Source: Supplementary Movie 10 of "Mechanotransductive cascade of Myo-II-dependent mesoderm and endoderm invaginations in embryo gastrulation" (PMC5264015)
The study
The authors film early Drosophila embryos around the end of cellularization and gastrulation, and use magnetic particles with micro-magnets, or a needle, to deform tissue. They test how mechanical strain relates to myosin-II, cell shape and tissue folding.

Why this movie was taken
It shows an embryo injected with RNAi against snail (sna), a gene expressed in the ventral mesoderm, with no magnetic stimulation listed. It is listed between a wild-type movie and a magnetically stimulated sna RNAi movie. Spider-GFP (green) labels cell membranes, so it outlines the cells. Single panel, live spinning-disc fluorescence; the view is probably the ventral (mesoderm) side near the cell apices. The movie lasts 774 s in 100 frames (about 8 s apart if evenly spaced). No clock or scale bar is seen in the first and last frames; the orientation of the embryo axes and the start time relative to cellularization are not stated for this file.

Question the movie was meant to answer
How do the outlines, apical areas and positions of these cells behave over time when sna is targeted by RNAi, and does the tissue change shape?

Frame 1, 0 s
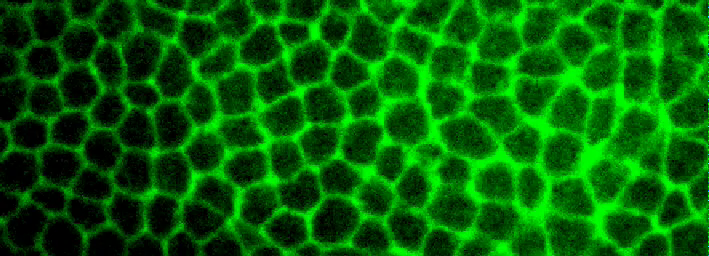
This is the single-layered epithelium of the early Drosophila embryo, probably its ventral mesoderm, built when membrane grew down between the nuclei of the syncytium. Spider-GFP marks the membranes, so each closed outline is one cell cut near its apex. In wild-type embryos, Twist and Snail specify these cells. Snail is needed for the early pulses of apical myosin-II, while Twist, through Fog signalling and T48, recruits Rho activity that builds a sustained medio-apical actomyosin network. Adherens junctions link these networks, so apices shrink, tension spreads along the tissue and the mesoderm folds inward. Knocking down sna should remove the pulses and stall this sequence. With no magnet to supply strain, the movie asks what the cells do on their own.

At the start the sheet is unfolded: outlines are closed, with no furrow and no band of collapsed apices. Cells are rounded polygons of unequal area, a few small or elongated, suggesting uneven or fluctuating apices rather than coordinated constriction. Membrane signal thickens where several cells meet, probably because rounded apices leave sloping or folded membrane between them. The stronger, hazier signal toward one end may only reflect a different optical depth on the curved embryo, so I would not read it as a regional difference in the cells.

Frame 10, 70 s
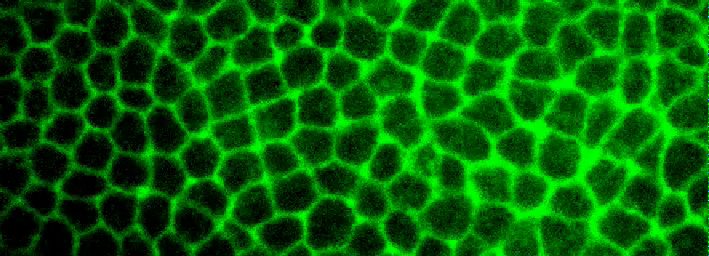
The epithelium stays flat, with no shared shrinkage toward a midline, but one of its cell corners is already being remodelled. In one cluster, the short boundary between two diagonally placed cells closes from about a quarter of a cell width to nearly a point. Four cells then almost meet, their remaining boundaries line up into a cross, and the rounded cells look squarer while their combined area changes by only about 2%. Tension along that short junction could have closed it, as at the start of a neighbour exchange, though cells pressing together could do the same. Elsewhere, recognisable cells persist among mostly the same contacts, and one or two large round apices flatten and look smaller and hazier without their neighbours following.

Spider-GFP cannot show myosin, and a small shift in focal depth through rounded apices could also alter their outlines. These modest changes therefore do not show that Snail-dependent pulses survived the RNAi. What is missing so far is coordinated constriction, as expected if those pulses are lost, although 70 s could also simply precede its onset.

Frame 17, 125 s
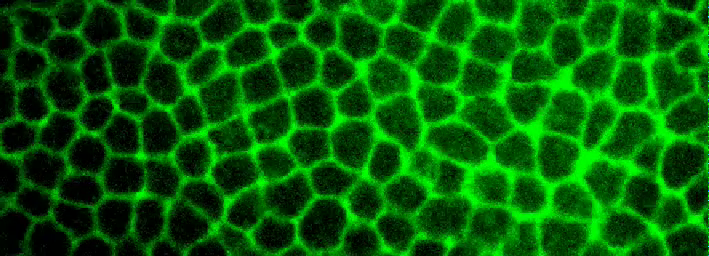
The epithelium remains a flat, cohesive sheet with no band of shrinking apices, while small areas pass between adjoining cells. The straight shared boundaries in the squarer cluster are still there, and its four cells still nearly meet, so they look like a lasting local balance of junctional tension and contact pressure rather than a brief pulse. The square cells expand by about 3 to 8%, while a small cell beside them loses about 8%, mostly by 110 s, and becomes rounder without regaining that area. A loss this small could be weak cortical contraction, squeezing by the expanding neighbours, or a change in the depth at which a rounded apex is cut. Toward the dimmer end, a short contact between two cells closes to a point, leaving a second place where four cells meet.

In wild-type mesoderm, pulses repeat about every 85 s before constriction starts, and most of those early pulses do not hold the area they lose (PMC4445457). This interval is therefore shorter than one such cycle. The lack of accumulated shrinkage fits loss of Snail-dependent pulsing, but a young wild-type embryo could look the same.

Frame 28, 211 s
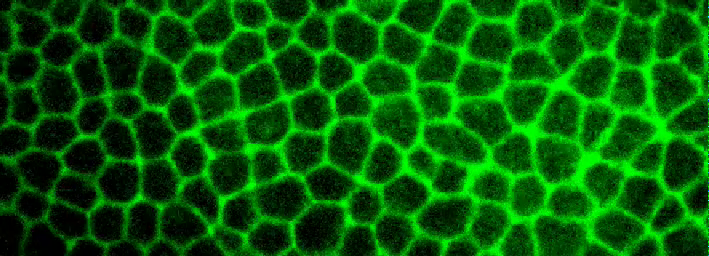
The epithelium still does not fold, and its cells are changing shape only locally. In the squarer cluster, the last trace of the short diagonal boundary disappears and the boundary separating one pair of cells from the other becomes a straighter, more continuous line, mainly after about 170 s. One cell flattens into a wedge against that line while its area hardly changes. A small cell bordering the cluster shrinks by about 9%, and one of the square cells widens by a similar fraction. A straightening chain of junctions suggests shared tension across several cells, probably from junctional or cortical actomyosin, though squeezing by neighbours could do the same. The four-cell meeting point does not clearly open into a new contact, so these cells are not visibly exchanging neighbours.

Elsewhere, a small, blurred apex gains a distinct outline from about 180 s. It may have risen or shifted in focus, so this is not evidence of a constricting cell. Small losses in a few apices remain uncoordinated, consistent with missing Snail-dependent collective constriction, although the unknown stage still limits that reading.

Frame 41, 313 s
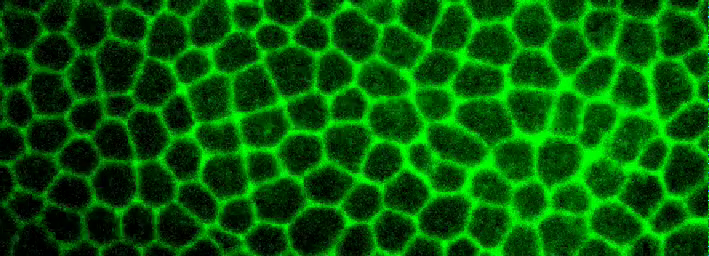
The epithelium still has no fold or midline band of small apices, but some cells now lose area and a few exchange neighbours. Near the thick junction of several cells toward the brighter end, one broad apex loses about a quarter of its area, mostly after about 240 s, becoming a slim, hazy-edged strip by 313 s. Its flanking cells gain roughly a tenth each: one changes from a pointed wedge to a broader, flat-based shape, and the tapered one rounds out. The narrowed cell could be contracting its own cortex, or its neighbours could be pushing in as they relax. Its blurred edges could also mean that its apex is tilting or sinking. A nearby apex beyond the large round cell shrinks by almost a fifth.

As the strip narrows, the broadened wedge meets the large round cell, where the strip had barely touched another cell. Toward the dimmer end, the four-cell point that formed earlier opens into a new contact. So a few four-cell corners are resolving, each separately. In the squarer cluster the straight chain persists and the flattened wedge cell regains a squarer shape. Isolated area losses with compensating gains fit the loss of Snail-dependent collective constriction, though the embryo's stage is still unknown.

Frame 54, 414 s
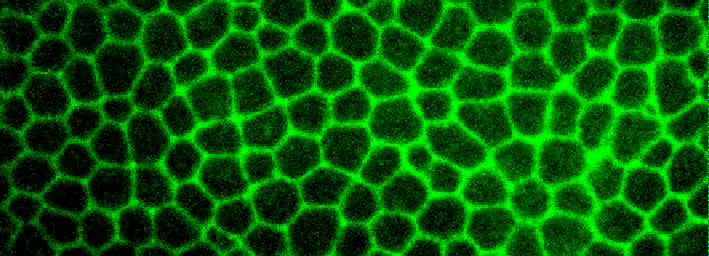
The epithelium stays flat, and the slim cell near the thick multicellular junction holds the narrow shape it reached by 313 s. For 100 s it neither closes further nor widens, and its outline sharpens, so it is not visibly sinking. It has therefore kept one step of area loss without adding another. That could be a single stabilised contraction, or a new passive balance after its neighbours spread.

Below the thick junction, a hazy apex loses about 7% of its area, mainly after about 344 s, and its darker, angular neighbour becomes a fuller polygon. That neighbour and the broad cell above it lengthen a new shared contact. It separates the hazy cell from a small cell that briefly touched it, and the small cell is pressed from an oval into a wedge. This is a small neighbour exchange, so the wedge shape probably follows from the new contact rather than from the small cell's own contraction. Toward the dimmer end, another new contact keeps growing to more than half a cell width. The chain in the squarer cluster persists. After nearly 7 minutes the total apical area of the tracked patch is about 5% larger than at the start, so these losses remain local. That strengthens the fit with lost Snail-dependent collective constriction, but without the embryo's stage it remains an inference.

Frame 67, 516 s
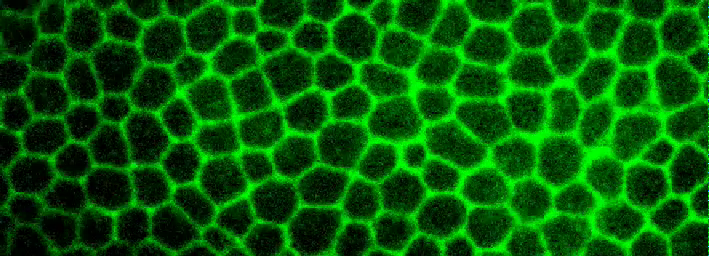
The epithelium is still unfolded, and its apices differ in whether they recover. Below the thick multicellular junction, the hazy apex that narrowed earlier stays slim until about 470 s, then regains about 8% of its area and rounds up by 516 s. A brief rise in cortical tension followed by relaxation could do this, as could elastic jostling between neighbours or a slight change in apical height. That narrowing was not locked in, unlike the ratcheted constriction known from wild-type mesoderm. The slim cell on the other side of the thick junction, in contrast, is still narrow, and the small wedge-shaped cell loses a further 8% without recovering. The contact that set this small cell apart from the hazy one continues to lengthen.

The squarer cluster also begins to give up area, about 6% for its four cells together, although its straight junction chain and four-cell meeting point remain. Beyond it, one broad apex becomes smaller and rounder and a small adjoining apex turns hazier, each by less than a tenth. No band of constriction forms. A mixture of reversed and retained small losses fits the absence of Snail-dependent collective constriction, still with the caveat of unknown stage.

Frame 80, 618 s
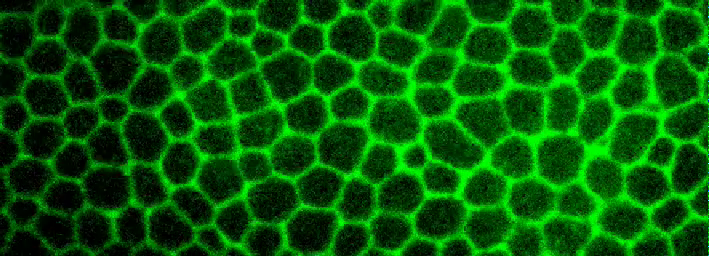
The epithelium stays flat and nearly constant in total apical area, but it is not locked: another four-cell meeting point now resolves. On the brighter side of the squarer cluster, two cells that had met only at a point form a new contact, which reaches about a quarter of a cell width by 618 s. In the extending germband, polarised junctional myosin drives such exchanges in a consistent direction. Here the openings are few and scattered, so slow relaxation of a crowded cell packing is probably enough to explain them.

In the squarer cluster itself, the near four-cell meeting point persists, so its forces remain closely balanced there. Three of its four cells lose another 5 to 6% of their area and the fourth holds, while a cell near the brighter end enlarges by about an eighth. Near the thick multicellular junction, the small wedge-shaped cell becomes rounder by 618 s and regains about 4% as its broad neighbour tilts and lengthens slightly, although a small change in apical height could contribute. After more than 10 minutes, the sheet shows slow local gains and losses but no spreading ratchet and no fold, as expected without Snail-dependent collective constriction. The unknown start stage still limits that conclusion.

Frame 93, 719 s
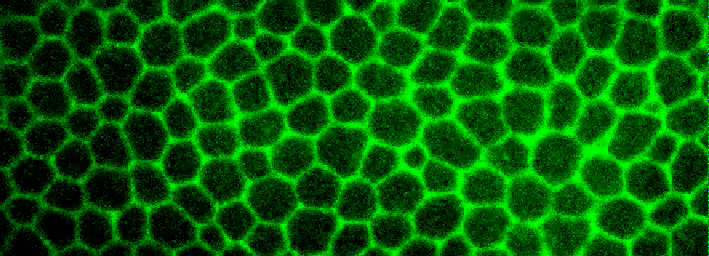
The epithelium is still trading small amounts of apical area between adjoining cells, with no fold. Next to the thick multicellular junction, a broad cell with a flat upper edge loses its corners and becomes rounder, mostly from about 670 s, without changing area. On its far side from that junction, a neighbouring apex shrinks by about 8% and turns hazier over the same period. The broad cell may be bulging as tension along its flat boundary eases, while its neighbour contracts weakly or is squeezed. The haze also allows a simpler reading, that the neighbour's apex has dipped or tilted out of the imaged plane. Its surrounding cells do not follow, so this is not the start of a spreading constriction. A very small apex between broad cells nearer the squarer cluster shrinks by about an eighth, and its neighbours do not follow either.

In the squarer cluster, the four-cell meeting point loosens. From about 640 s a short boundary, up to a quarter of a cell width, reopens between the same two diagonal cells that shared one at the start, and the straight chain becomes slightly kinked. The cells thus approached an exchange, paused for minutes and backed out, as could happen if junctional tension there has eased. After almost 12 minutes, the tissue's persistent flatness continues to fit loss of Snail-dependent collective constriction, with the stage still unknown.

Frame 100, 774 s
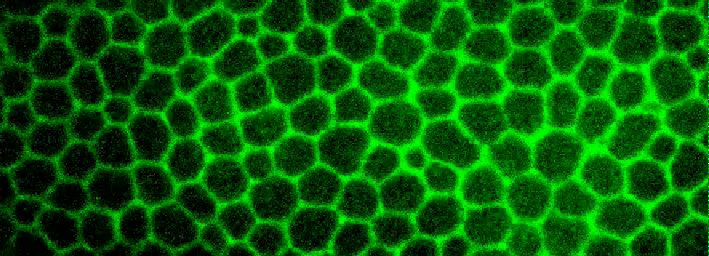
The epithelium ends the movie as a flat, cohesive sheet with no fold and no band of constricted apices, though its cells are packed less evenly than at the start. Over this last minute, the hazy apex beside the thick multicellular junction regains about half of the area it had lost, while its broad neighbour keeps its area, so that narrowing was not a ratcheted step. In the squarer cluster, the reopened boundary shortens again, bringing the four cells back close to one point.

Over almost 13 minutes, total apical area has stayed within about 5% of its starting value, but individual cells have diverged: of 66 tracked cells, eight end at least 15% smaller and fourteen at least 15% larger. One small cell bordering the squarer cluster has lost about a third of its area almost steadily, and the slim cell near the thick junction never regained its early width. Stable area loss is therefore possible in single cells, and those that shrink are scattered rather than grouped. Junctions and cortex seem mechanically intact, since contacts have also been lost and gained without gaps. What is missing is probably the collective medio-apical contraction that Snail-dependent pulses help launch. Spider-GFP cannot confirm the myosin state, and the unknown start stage leaves simple youth possible.

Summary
In wild-type mesoderm, Snail and Twist drive apical myosin-II. Snail is needed for early pulses, and Fog and T48 downstream of Twist sustain contraction. Junctions spread the tension and the tissue folds. Here sna was knocked down without magnetic stimulation, and the epithelium stayed a flat, continuous sheet from 0 to 774 s. Total apical area of the tracked patch rose about 5% by 414 s and ended about 2% above its start. Individual cells diverged: eight of 66 ended at least 15% smaller and fourteen at least 15% larger, with no clustering. Near the thick multicellular junction, one apex lost about a quarter of its area between 211 and 313 s and stayed narrow. A hazy apex below it narrowed by 414 s but recovered from about 470 s. A small cell bordering the squarer cluster lost about a third of its area almost steadily. Several four-cell corners slowly resolved into new contacts. Some losses therefore lasted, but none spread into coordinated constriction.

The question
The movie answers partly. The visible tissue does not fold: outlines remain closed, most neighbours persist, and no band of small apices forms. In the paper's wild-type movie, by contrast, cells near the ventral midline shrink to roughly half their apical area between about 260 and 480 s, and a furrow is present by about 690 s. The two embryos are not stage-matched, so youth remains possible. A companion movie of sna RNAi with labelled myosin-II shows these same cells, frame for frame. There, the myosin signal over the middle of a cell tends to rise as its apex shrinks (correlation about -0.4, absent for Spider-GFP), so weak myosin fluctuations probably persist. Brief area fluctuations are about 2%, similar to those of wild-type cells one or two rows from the midline before constriction, so their size alone does not prove that pulses are lost. What clearly differs is the collective, accumulating loss of area. This fits loss of Snail-dependent constriction, but knockdown was not measured here. The companion is listed as 534 s rather than 774 s for the same sequence, so absolute rates are uncertain by about 30%.

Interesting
1. In the squarer cluster, a short boundary closes to a near four-cell point by about 70 s, stays closed for minutes, then reopens between the same two cells around 640 to 720 s. Elsewhere, at least three corners do exchange: one toward the dimmer end from about 250 s, one beside the small wedge-shaped cell from about 290 s, and one near the cluster from about 560 s. The contact changes are fairly certain; the cause is not. Laser-cutting junctions and imaging myosin and E-cadherin would separate active tension from slow relaxation of packing.

2. A very small apex, hazy early and distinct from about 180 s, loses about a third of its area between 211 and 774 s while lying among broad neighbours and thick membrane signal. It may be a cell with a narrowing or lowered apex, or one leaving the sheet. The shrinkage is clear; its 3D shape is not. Depth stacks would show it.

3. Cells toward the dimmer end drift by half to three-quarters of a cell width, mostly before 414 s, and come back slightly after about 620 s, while those near the thick junction barely move. The accompanying 5% rise in apical area suggests slight stretch, but rotation of the curved embryo could also spread the cells apart in projection. I have good confidence in the difference and low confidence in stretch. Tracking cells in 3D against a fixed eggshell mark would separate these.

